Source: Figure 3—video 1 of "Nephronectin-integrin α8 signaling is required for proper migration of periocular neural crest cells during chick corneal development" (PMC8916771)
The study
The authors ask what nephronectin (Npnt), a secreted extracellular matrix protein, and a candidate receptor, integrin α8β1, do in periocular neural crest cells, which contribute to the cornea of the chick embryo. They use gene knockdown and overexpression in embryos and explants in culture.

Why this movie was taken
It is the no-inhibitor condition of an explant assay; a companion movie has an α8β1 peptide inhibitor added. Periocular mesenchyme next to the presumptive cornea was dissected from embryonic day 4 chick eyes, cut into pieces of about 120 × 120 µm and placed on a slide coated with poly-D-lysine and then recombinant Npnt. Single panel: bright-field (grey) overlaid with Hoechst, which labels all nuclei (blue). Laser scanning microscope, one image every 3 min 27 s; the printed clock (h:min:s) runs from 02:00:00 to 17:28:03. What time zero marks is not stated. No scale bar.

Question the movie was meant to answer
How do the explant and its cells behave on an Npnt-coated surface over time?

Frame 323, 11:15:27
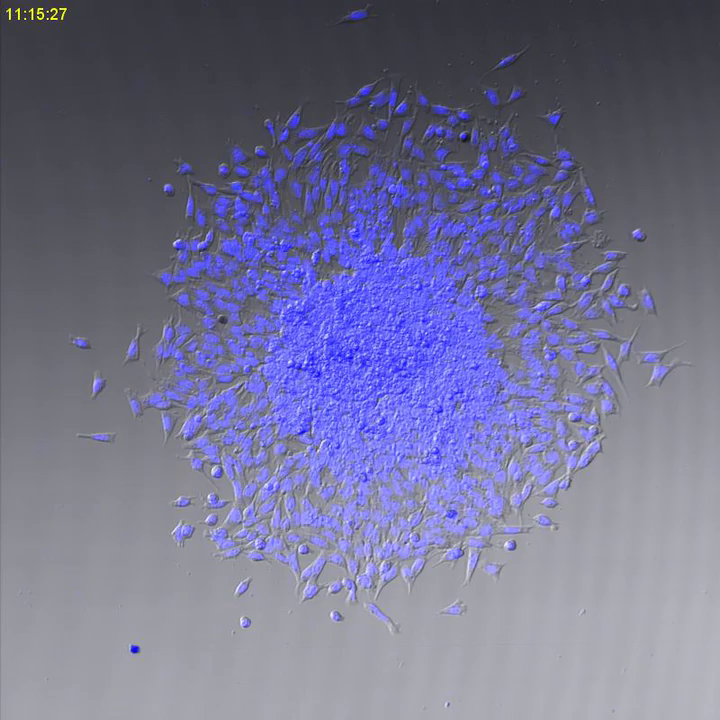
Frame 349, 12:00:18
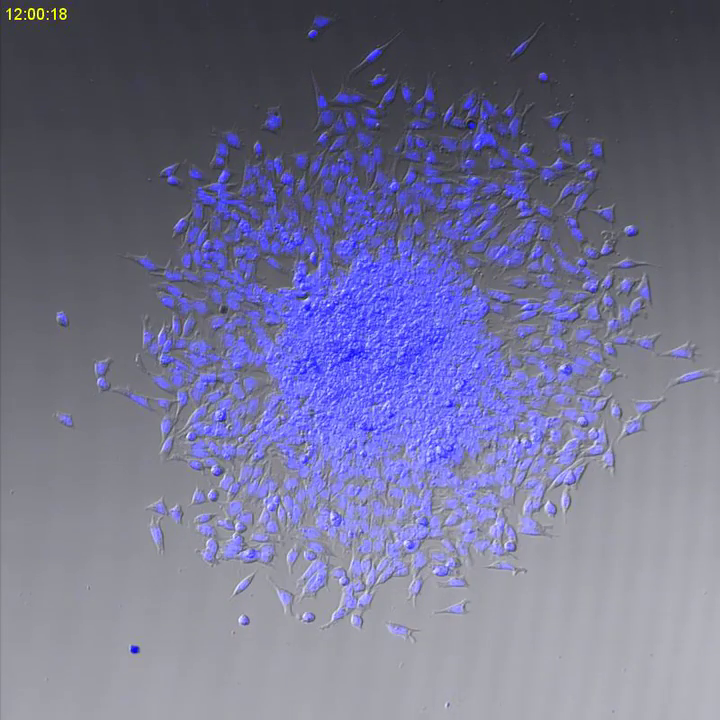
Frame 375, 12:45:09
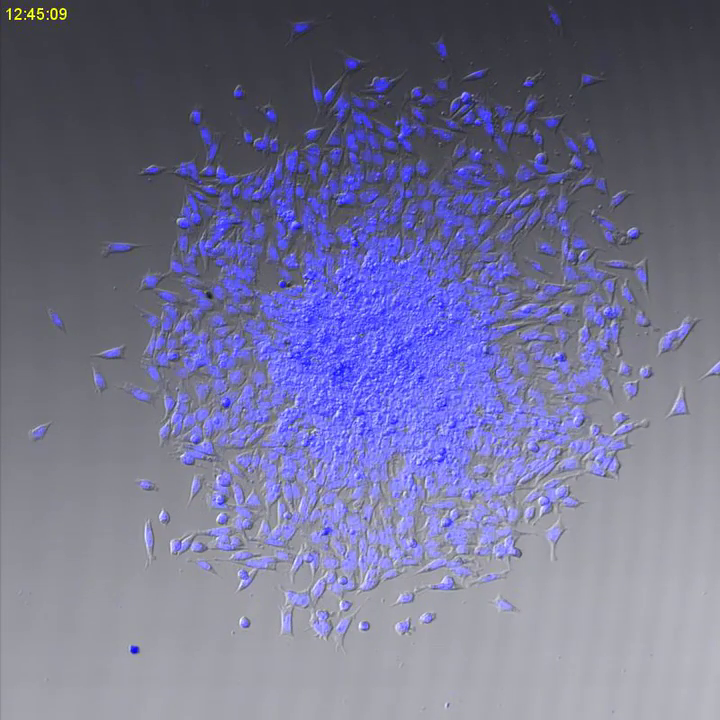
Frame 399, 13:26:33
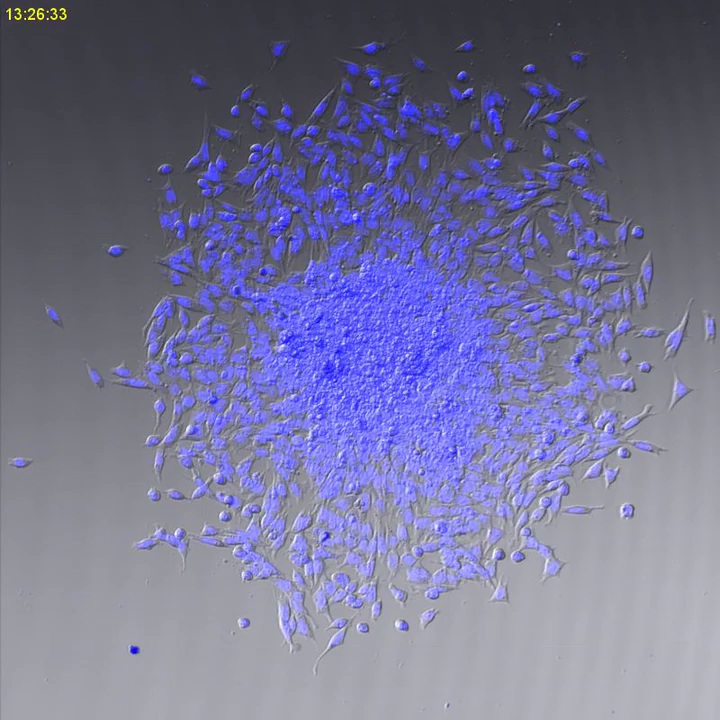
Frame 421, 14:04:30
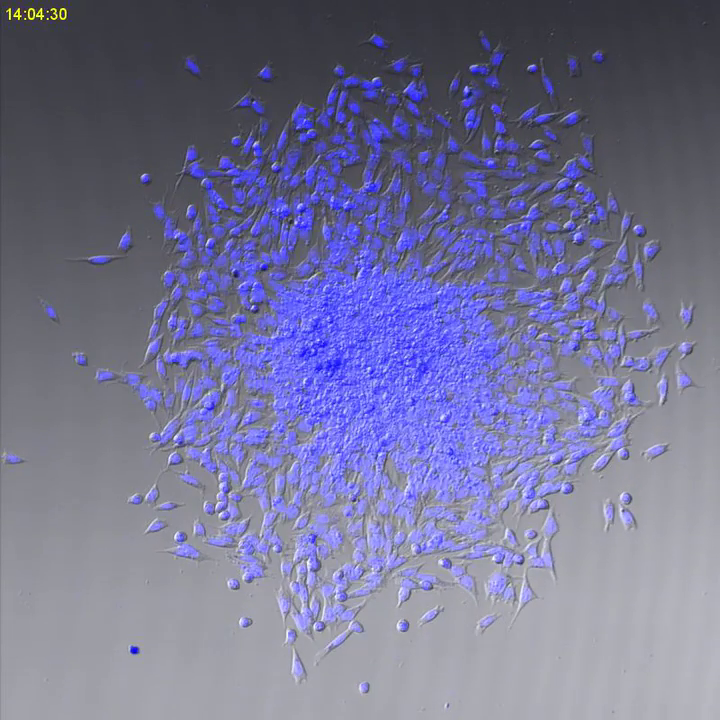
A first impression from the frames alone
The core spreads, then pulls back in abrupt, partly reversible steps while cells keep migrating out: a possible tissue 'dewetting' switch. Seen: the packed core broadens until about 10:00. It then loses about a sixth of its area at 11:12-11:40 and again at 14:53-15:34, and tightens by about a seventh at 16:15-16:40, with partial recoveries between (estimates from the notes). No matching burst of cells leaves the front. Steady cell loss should shrink the core gradually and should not reverse. Known: tissue on an adhesive surface can spread or retract depending on the balance between contractility with cell-cell cohesion and traction on the substrate. Inferred: the cohesive centre may cross that balance intermittently while its edge stays migratory.

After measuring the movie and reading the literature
Explant core shrinks mainly by shedding cells
In the one movie without inhibitor, the packed centre of a chick eye-mesenchyme explant on nephronectin spreads and then shrinks by about a third, mostly because cells leave its edge, with two short spells when its outward flow stops or turns slightly inward; in the one movie with the integrin α8β1 blocker, the centre instead pulls itself into a small compact mass.

A piece of periocular mesenchyme on nephronectin spreads and sends out cells. The first reader saw its packed core later shrink in abrupt, reversible steps and suggested a dewetting switch. No force, height or replicate data exist to test cause, and there is one movie per condition, so what follows describes two explants.

In the control the rise and fall are real. Core area peaks at 8-9.5 h and drops by about a third by 16 h, in all 12 segmentations tried. The steps are weaker than described: two of three remain, each a slower decline, with recoveries of at most 5% and area statistics close to chance.

Tissue motion says more. If the core were dewetting, its tissue should flow inward. Summed over 8-17 h it flows outward in nine of nine analysis settings, while nuclei outside more than double. The net shrinkage is therefore mainly cells leaving the packed zone. During the two declines, at 11.0-11.8 h and 14.2-15.3 h, outward flow stops or turns slightly inward, in nine and eight of nine settings; the slowing is clear, the reversal marginal. Fewer nuclei than usual appear outside in both. The first episode is inward in six of eight sectors and opens a gap at the edge; the second does neither. The reader was right that no burst of leaving cells explains the steps, but the overall loss does not need dewetting.

The inhibitor movie is the better example. The core spreads, then from 6 to 13.4 h loses about 65% of its area while only about 80 further nuclei are detected outside, half of them before 8 h. Its tissue flows inward and it ends compact and brighter, while released cells stay spread. That is retraction, not shedding. Against a tidy account, summed core blue halves, which saturation, piling or cell loss could cause, and flow and area disagree early and late. The inhibited explant also began smaller.

The paper reports fewer migratory cells with inhibitor, and its stills show compact cores at 12 and 24 h, so the end state is in print; the passages read do not describe the retraction. Figure 8 and both author response images show no explants. Dewetting at weak matrix adhesion is a known idea for cell aggregates (PMC11285874). What is left is a new tissue and integrin, in one movie.

Useful next tests: core-area curves for the N=6 explants per condition matched for size, z-stacks, and inhibitor with ROCK inhibitor. If contractility drives the retraction, it should then disappear.

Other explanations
1. Pure shedding in random bursts as the whole story for the control. For: weak step statistics (p=0.02-0.08); episode 2 shows no gap and near-zero sector flow. Against: fewer, not more, nuclei appear outside in both episodes, quadrants co-vary, strain drops. 0.25.
2. Segmentation, focus or drift artefact. Against: 12 settings, smooth drift, no sharpness jump, threshold-independent flow follows area change, r=0.84. A z-shift or motion of an upper cell layer in a single plane cannot be excluded. 0.1.
3. Local tearing. A void is visible at upper left about 11:15-12:10, but flow is inward in 6 of 8 sectors. 0.3 as trigger of episode 1.
4. Full dewetting switch in the control. Against: net outward strain in 9 of 9 settings, cells outside the edge always move outward. 0.05.
5. Inhibitor movie: retraction from a smaller or thicker starting explant, or from toxicity, rather than from the blocker. The starting core was smaller (about 9,200 px²; after the brightness jump the control is about 19,000). Released cells stay spread, and Figs 3F and 7-supplement 1C,D show the same compact end state. 0.35.

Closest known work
Nearest opened: PMC11285874, Confinement induces internal flows in adherent cell aggregates. Same: aggregate with outward-moving cells at the edge and inward core flow by PIV, repeated inward waves under confinement, and a statement, citing earlier work, that weak cell-matrix tension gives de-wetting. Differs: S180 aggregates on fibronectin gels, inward flow produced by confinement, blebbistatin rather than an integrin blocker in the passages read. Left as new: the time course (spread, then retraction with few cells leaving) in neural crest mesenchyme on Npnt with α8β1 blocked, in one movie; and two brief stalls in one control.
PMC8916771 (source, opened): shows the end state, see above.
PMC12442610 (opened by keyword only; no dewetting passage returned). PMC11908352 and PMC8786814: search results only, active wetting in epithelia.
PMC4050549 could not be opened. Douezan & Brochard-Wyart 2012 and Perez-Gonzalez 2019 were seen only in a reference list. 'Shivering' of aspirated aggregates is recalled from memory and was not found: a lead only.

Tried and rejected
- Three steps of a sixth to a seventh: two slower declines remain, the third is absent.
- Regular oscillation: no sustained period, one rebound of 0.2 in the autocorrelation.
- Thickening of the control core: blue per area stays 132-138, so no sign of it; no z data.
- Conservation of core blue as proof of pure retraction with inhibitor: it FAILED. Summed core blue halves (2.97e6 at the end of 6-8 h to 1.44e6 at 13.4 h) while few nuclei appear outside. Display saturation, out-of-plane piling or unseen cell loss could explain it; I cannot tell which.
- Other inhibitor results that do not fit simply: interior strain is already negative at 3-6 h while area still rises, and strain at 13.4-15.5 h is -0.12 while area is steady, so absolute strain there is biased or includes upper-layer motion.
- In the control, dewetting would tend to smooth the outline; solidity stays 0.86-0.92 with no trend to rounding.
- First debris check returned no value (wrong crop), repeated in a check.
- Searches for integrin-blocked or stepwise dewetting in neural crest or mesenchyme found none; open titles and abstracts only.

